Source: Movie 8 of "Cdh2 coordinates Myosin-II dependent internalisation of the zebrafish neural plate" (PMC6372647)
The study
The authors use live confocal imaging, cell segmentation and mutant analysis to examine how cells of the prospective hindbrain neural plate leave the surface and move inward, and what the adhesion protein Cdh2 (N-cadherin) and Myosin-II do in this.

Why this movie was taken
It covers the neural plate of an embryo labelled cdh2/pac (the parachute mutant of cdh2), for comparison with similar wild-type movies of medial and lateral zones. It is a single-panel dorsal view of a segmentation, not raw fluorescence. Each patch is the dorsal surface profile of one superficial neural plate cell, derived from membrane-labelled cells; white lines separate cells. Grey level codes profile area within the movie: darker is smaller, lighter is larger. The plain pale grey surround is outside the segmented area. The blue arrowhead marks the tissue midline. Individual profiles cannot always be followed between frames. Stated as 11.5-12.5 hours post fertilisation, one frame every 5 min (the file has 16 frames, slightly more than this implies). No clock or scale bar is visible.

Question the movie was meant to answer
How do the sizes and positions of dorsal cell surface profiles across the plate behave over time in this mutant?

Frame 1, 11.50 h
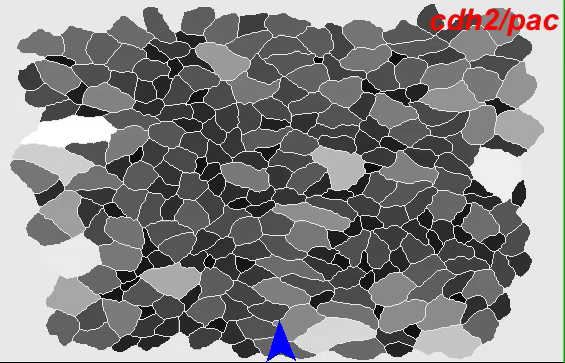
The hindbrain neural plate is a sheet of cells at this stage, and its superficial cells are already very uneven in how much dorsal surface they expose. In wild-type zebrafish, plate cells converge on the midline, shrink their dorsal surfaces and sink inward, which helps turn the plate into a solid neural keel. Contractile actomyosin is thought to shrink those surfaces, while Cdh2 couples neighbouring cells mechanically, so that one cell's contraction pulls on the next and leaving cells do not disrupt the sheet. The experiment asks whether surfaces still shrink in an orderly way, and in the right place, when Cdh2 is lost.

In this mutant the plate is still a continuous mosaic. Very small profiles, candidates for cells near to leaving, lie singly or in short chains on both sides of the midline and well out laterally, rather than gathering in one clear medial band. Some sit directly beside much larger cells, including a few close to the midline. The largest profiles are mostly peripheral and could be flattened or dividing cells, or incompletely segmented ones. Many cells are elongated across the midline axis, as convergence might produce. A single frame cannot show whether any small surface is shrinking, re-expanding or about to disappear.

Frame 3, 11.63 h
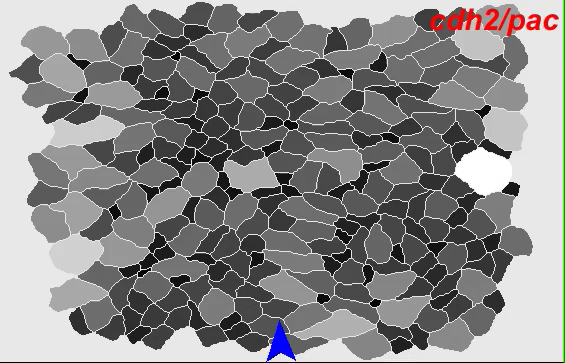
Plate cells are still converging without normal Cdh2. Recognisable lateral cells on both sides move toward the midline by about a fifth to a half of a cell width in about 8 min, and the tissue between them narrows by about 4%. Convergence therefore doesn't strictly require this cadherin, though wild-type speed can't be judged here.

Shrinkage remains patchy. Two tiny profiles just lateral to the midline stay tiny and in place, wedged between much larger cells, so a small surface doesn't mean immediate departure. Another small one, farther along the plate near the segmentation edge, is lost by the end and may have internalised, although missed segmentation would look the same.

Some large surfaces prove labile. One near-midline cell rounds up, then loses about a third of its area, while a second profile appears beside it where two or three small ones had been. That could be a mitosis with one daughter, or a merging of small outlines. The large pale cell farther along the midline loses about a quarter of its area but remains one cell, and neighbours take up the space. Other near-midline cells enlarge meanwhile, so surface areas are not falling uniformly.

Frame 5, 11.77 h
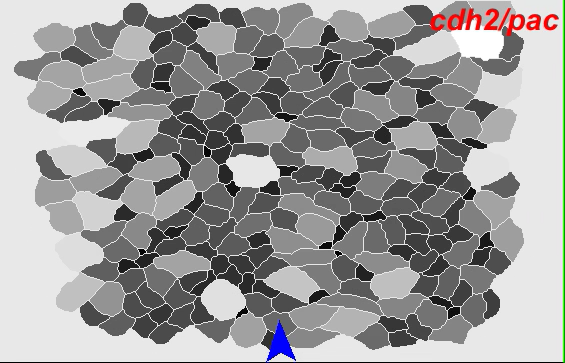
Plate cells keep changing surface area one by one rather than shrinking as a coordinated group. One cell to the side of the midline swells and becomes almost circular, gaining about 40% in area. It is still undivided, so it is probably rounding for mitosis. A small neighbour is meanwhile reduced to a sliver against it. That cell may be constricting, or the rounding cell may simply be squeezing it.

At least one small surface does go. One of the two tiny paramedian profiles noted earlier is no longer seen and the larger cells around it meet, while its partner persists and looks slightly broader. Internalisation is the likely explanation, though missed segmentation isn't excluded. A tiny profile beside a broad, elongated lateral cell has a different outcome: a profile about twice its size occupies its place, so it may have re-expanded, unless it left and a neighbour spread. A lateral chain of small profiles rearranges but stays. Some cells can thus apparently leave without normal Cdh2, but small size poorly predicts when.

Lateral cells still edge medially, narrowing the tissue by only about 2%. Typical profile area is unchanged, so the plate-wide paling reflects rescaled grey levels, not general expansion.

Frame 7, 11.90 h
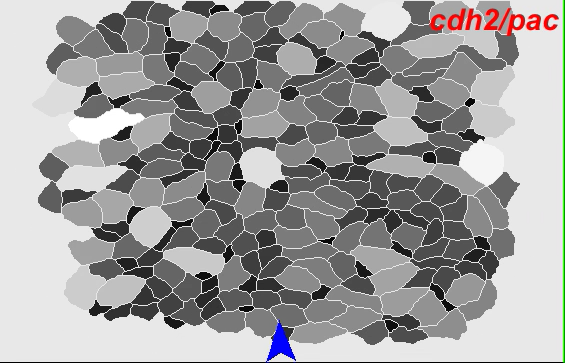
Swelling and retraction are repeatedly changing how much surface plate cells expose, on top of any inward movement. The circular cell flagged earlier as probably mitotic now shrinks to less than half its area within about 8 min, yet stays a single outline with no daughter pair beside it. It could have divided with one daughter deeper, or withdrawn its own surface, so its mitosis is unproven. The sliver beside it apparently stays narrow after the pressure should have eased, so constriction becomes a more plausible explanation than squeezing alone.

Three other large cells are round by the end. The one near the midline and the one at the lateral edge were already large and become rounder without gaining area. The one at mid-distance swells by almost half from an irregular polygon, then stays circular. Some of its small neighbours narrow or bend around it, probably deformed by the rounding cell.

Elsewhere, small cells just lateral to the midline narrow to slivers and may be constricting, while a broad lateral cell enlarges and lengthens toward the midline. Lateral cells continue moving medially. Convergence thus persists in the mutant without uniform surface shrinkage.

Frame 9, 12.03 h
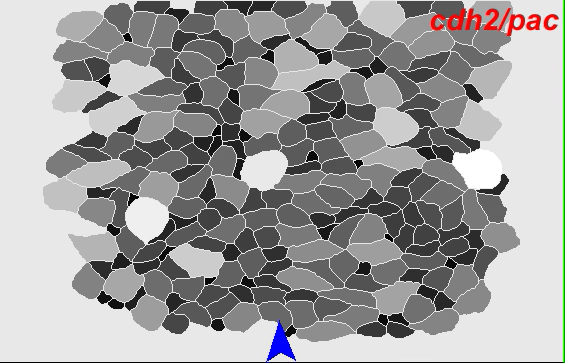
Elongated lateral cells are moving medially while reducing their exposed surface. In two on the same flank, the medial tip barely advances while the outer end draws in, so each cell becomes shorter and smaller. Trailing-end retraction would explain this, though their outer limits lie at the segmentation edge and may be clipped. A broad cell nearby moves the same way yet enlarges, so convergence and surface shrinkage are not tightly linked in these mutant cells.

The three round, probably mitotic cells all persist undivided for about 8 min, consistent with lengthy mitotic rounding. The one at mid-distance ends larger and teardrop-shaped, and the tiny cell against it narrows further. Beside the round lateral-edge cell, an outer neighbour shrinks progressively to a crescent, perhaps through constriction, compression or clipping. A broad cell on that flank becomes rounder and may be next to divide.

Small profiles beside the midline persist as a group, so prompt internalisation isn't evident there.

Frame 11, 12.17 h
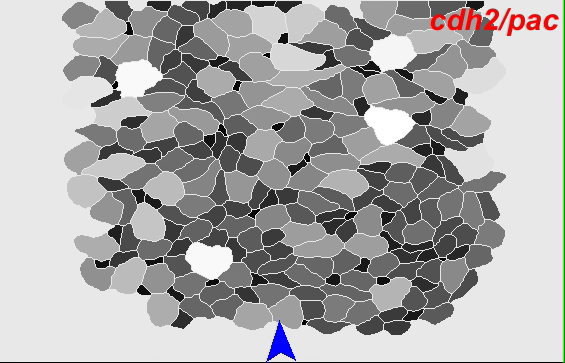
Swelling of superficial plate cells proves transient, and their neighbours recover when it ends. All three round cells lose over a quarter of their area within about 4 min, yet no clear daughter pair replaces them. The near-midline cell then becomes an ordinary polygon and the mid-distance one an oval. Each remnant could be one daughter, with its sister unrecognised or deeper, or an undivided cell withdrawing surface. Mitosis remains probable but unproven.

The sliver beside the near-midline cell more than doubles in area as that cell shrinks, another neighbour spreads into the freed space, and the crescent at the lateral edge also more than doubles. These cells were therefore probably squeezed rather than constricting irreversibly, so a small surface can be temporary in this mutant.

Four other large cells stand out on the two flanks, but only one clearly grows, by about 70%, and may be entering mitosis. The other three were already large and end near their starting areas; two have notched outlines that could reflect early division or merged segmentation. Lateral cells still shift medially, while the small paramedian group largely persists, so convergence continues without coordinated surface loss.

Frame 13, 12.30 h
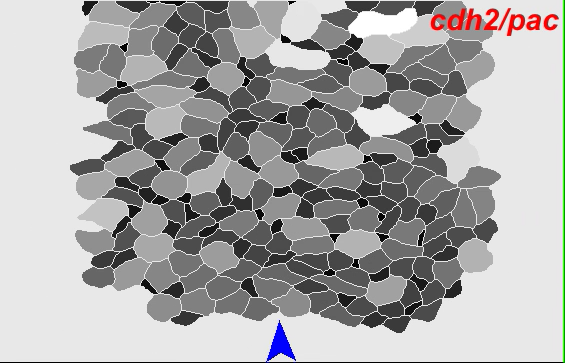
Some of the small paramedian cells do now appear to leave the surface. On one side of the midline, a tiny profile in that group narrows to a sliver and then disappears, as does a still smaller one beside it, while adjoining cells meet where they had been. Internalisation is likely, though missed segmentation is possible. Departure is thus staggered rather than absent.

Nearby, a wedge-shaped cell loses its pointed end and stays small while its lateral neighbour expands into the space. Shrinkage of one cell is thus offset by spreading of another, which keeps the surface mosaic contiguous without normal Cdh2. Small gaps between cells, which are known to be more frequent in cdh2 mutants (PMC12509490), would not show in these outlines.

Of the four large cells noted last time, three shrink, one of them only after swelling further. The fourth lengthens across the midline axis, develops a shallow waist, then tapers without a visible split, leaving division unproven. Rounded cells on both flanks still move medially by roughly a third of a cell width, so convergence continues.

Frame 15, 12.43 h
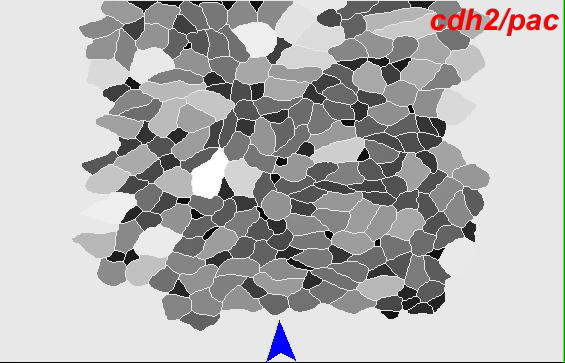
The sheet keeps losing its smallest surfaces on one side of the midline, and remaining cells take up the vacated area. Two tiny profiles at mid-distance persist for about 4 min, then are gone by the end, and the cells around them become broader, adjoining polygons. Internalisation is the likely cause, though missed segmentation could look the same. The paramedian small cells on this side also thin out, yet isolated tiny surfaces remain, so departure is still staggered without normal Cdh2.

A very large, tapered cell on the same flank first becomes blunter, then is abruptly replaced by two main profiles and smaller ones. The main two together cover about the parent's area, so division is plausible, but corrected segmentation of merged cells could also explain so many pieces. A round neighbour becomes angular without visibly splitting.

Lateral cells on both flanks move slightly medially, so convergence continues. On the other side, one near-midline cell swells by roughly 30% within about 4 min and becomes the largest in the plate, and a pale neighbour grows by nearly a fifth. Cells close to the midline can thus still expand their surfaces when wild-type cells there would be expected to shrink them.

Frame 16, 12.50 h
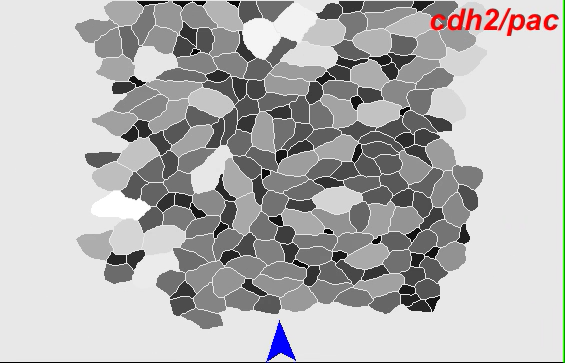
Plate cells are still exchanging surface area locally at the end of the hour. On one flank, a small wedge-shaped cell disappears and the pointed end of a large lateral cell takes its place, so the small cell probably internalised and its neighbour spread, unless segmentation merged the two.

The pale cell beside the large near-midline one narrows and loses nearly a fifth of its area, while a second pale profile of similar size now lies end to end with it along the plate. They look like a daughter pair, but together they cover about 1.6 times the pale cell's former area, and the second lies where other cells had been. A neighbour's expansion therefore fits at least as well as division. The wedge between the two large cells thins to a curved sliver, through constriction or squeezing.

On the opposite flank, one broad cell loses area while two others swell into ovals. Both outer margins edge medially, so convergence continues.

Tiny paramedian profiles remain, and small cells are still scattered laterally among large ones. In this mutant, then, cells converge and some probably leave, but small surfaces never gather into a clear medial pattern.

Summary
Neural plate cells converge on the midline, and superficial cells can leave the surface by shrinking their dorsal profiles; Cdh2 normally couples neighbours mechanically. Without normal Cdh2, this plate still converged. Its tissue narrowed by about a quarter between 11.50 and 12.50 h, with almost no lengthening along the body axis. Profiles became only slightly smaller (mean area about 14% lower in a patch followed with the tissue) and fewer (about 13%), so some cells probably left the surface. Area nevertheless changed cell by cell. Small profiles were scattered among large ones from the start. Several cells swelled or rounded around 11.77-12.03 h, perhaps for mitosis, and squeezed their neighbours; when they shrank near 12.10-12.17 h, squeezed neighbours broadened again. Clear daughter pairs were rarely seen. Some tiny profiles vanished, including paramedian ones around 12.30 h, while adjoining cells spread into their places, so probable internalisation was staggered. By 12.50 h, large and tiny profiles still lay side by side, near the midline and laterally. Times are approximate, because the file has more frames than the stated interval implies.

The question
Largely answered for this embryo. Profile sizes stay heterogeneous, and small ones become slightly commoner everywhere rather than gathering medially: profiles below 0.3 of the starting median area rise from about 8 to 11% medially, 5 to 12% at mid-distance and 2 to 10% laterally. In the matched wild-type movies the zones diverge. Medially, typical area falls by about a third and such tiny profiles rise from 5 to 26%, while lateral profiles hardly change. So the mutant lacks the wild-type medial concentration. Positions shift medially throughout. The movie cannot show whether vanished cells internalised, rescaled grey levels prevent comparing shades between frames, and this is one embryo per condition with wild-type recorded half an hour earlier (11-12 h). A later study also found that fewer cells shrink in cdh2 mutants (45% against 64%) and that midline cells stay large; cells in both pulse every 2-3 min by 5-10% of their area, too fast and too small to resolve here (PMC12509490).

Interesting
First, rounding cells temporarily deform their neighbours: the sliver beside the near-midline round cell and the crescent at the lateral edge, both small at 12.03 h, more than doubled in area by 12.17 h as the round cells shrank. Small surfaces may therefore sometimes reflect passive compression rather than constriction. I am fairly sure of the deformation, less of mitosis as its cause. Imaging membrane, histone and Myosin-II reporters together, with and without mitotic block, would test it.

Second, neighbours spread as small profiles disappear (12.30-12.50 h), which could keep the mosaic contiguous without normal Cdh2, perhaps through other adhesion molecules. I am fairly sure of the area exchange, but not of internalisation or mechanism, and drawn outlines would hide small gaps. Three-dimensional tracking of mosaically labelled cells would show departure; recoil after laser cuts would test residual coupling.

Third, the narrowing is not converted into axial lengthening; the lost surface is shared about equally between smaller profiles and fewer profiles. Convergence of the surface may thus persist while medially focused shrinkage fails, which could help explain why mutant tissue later stays spread dorsally in a T-shape. I am moderately sure of the area budget, but the link to the T-shape is a guess. Tracking surfaces and depth together in several mutants and wild-type siblings would test it.

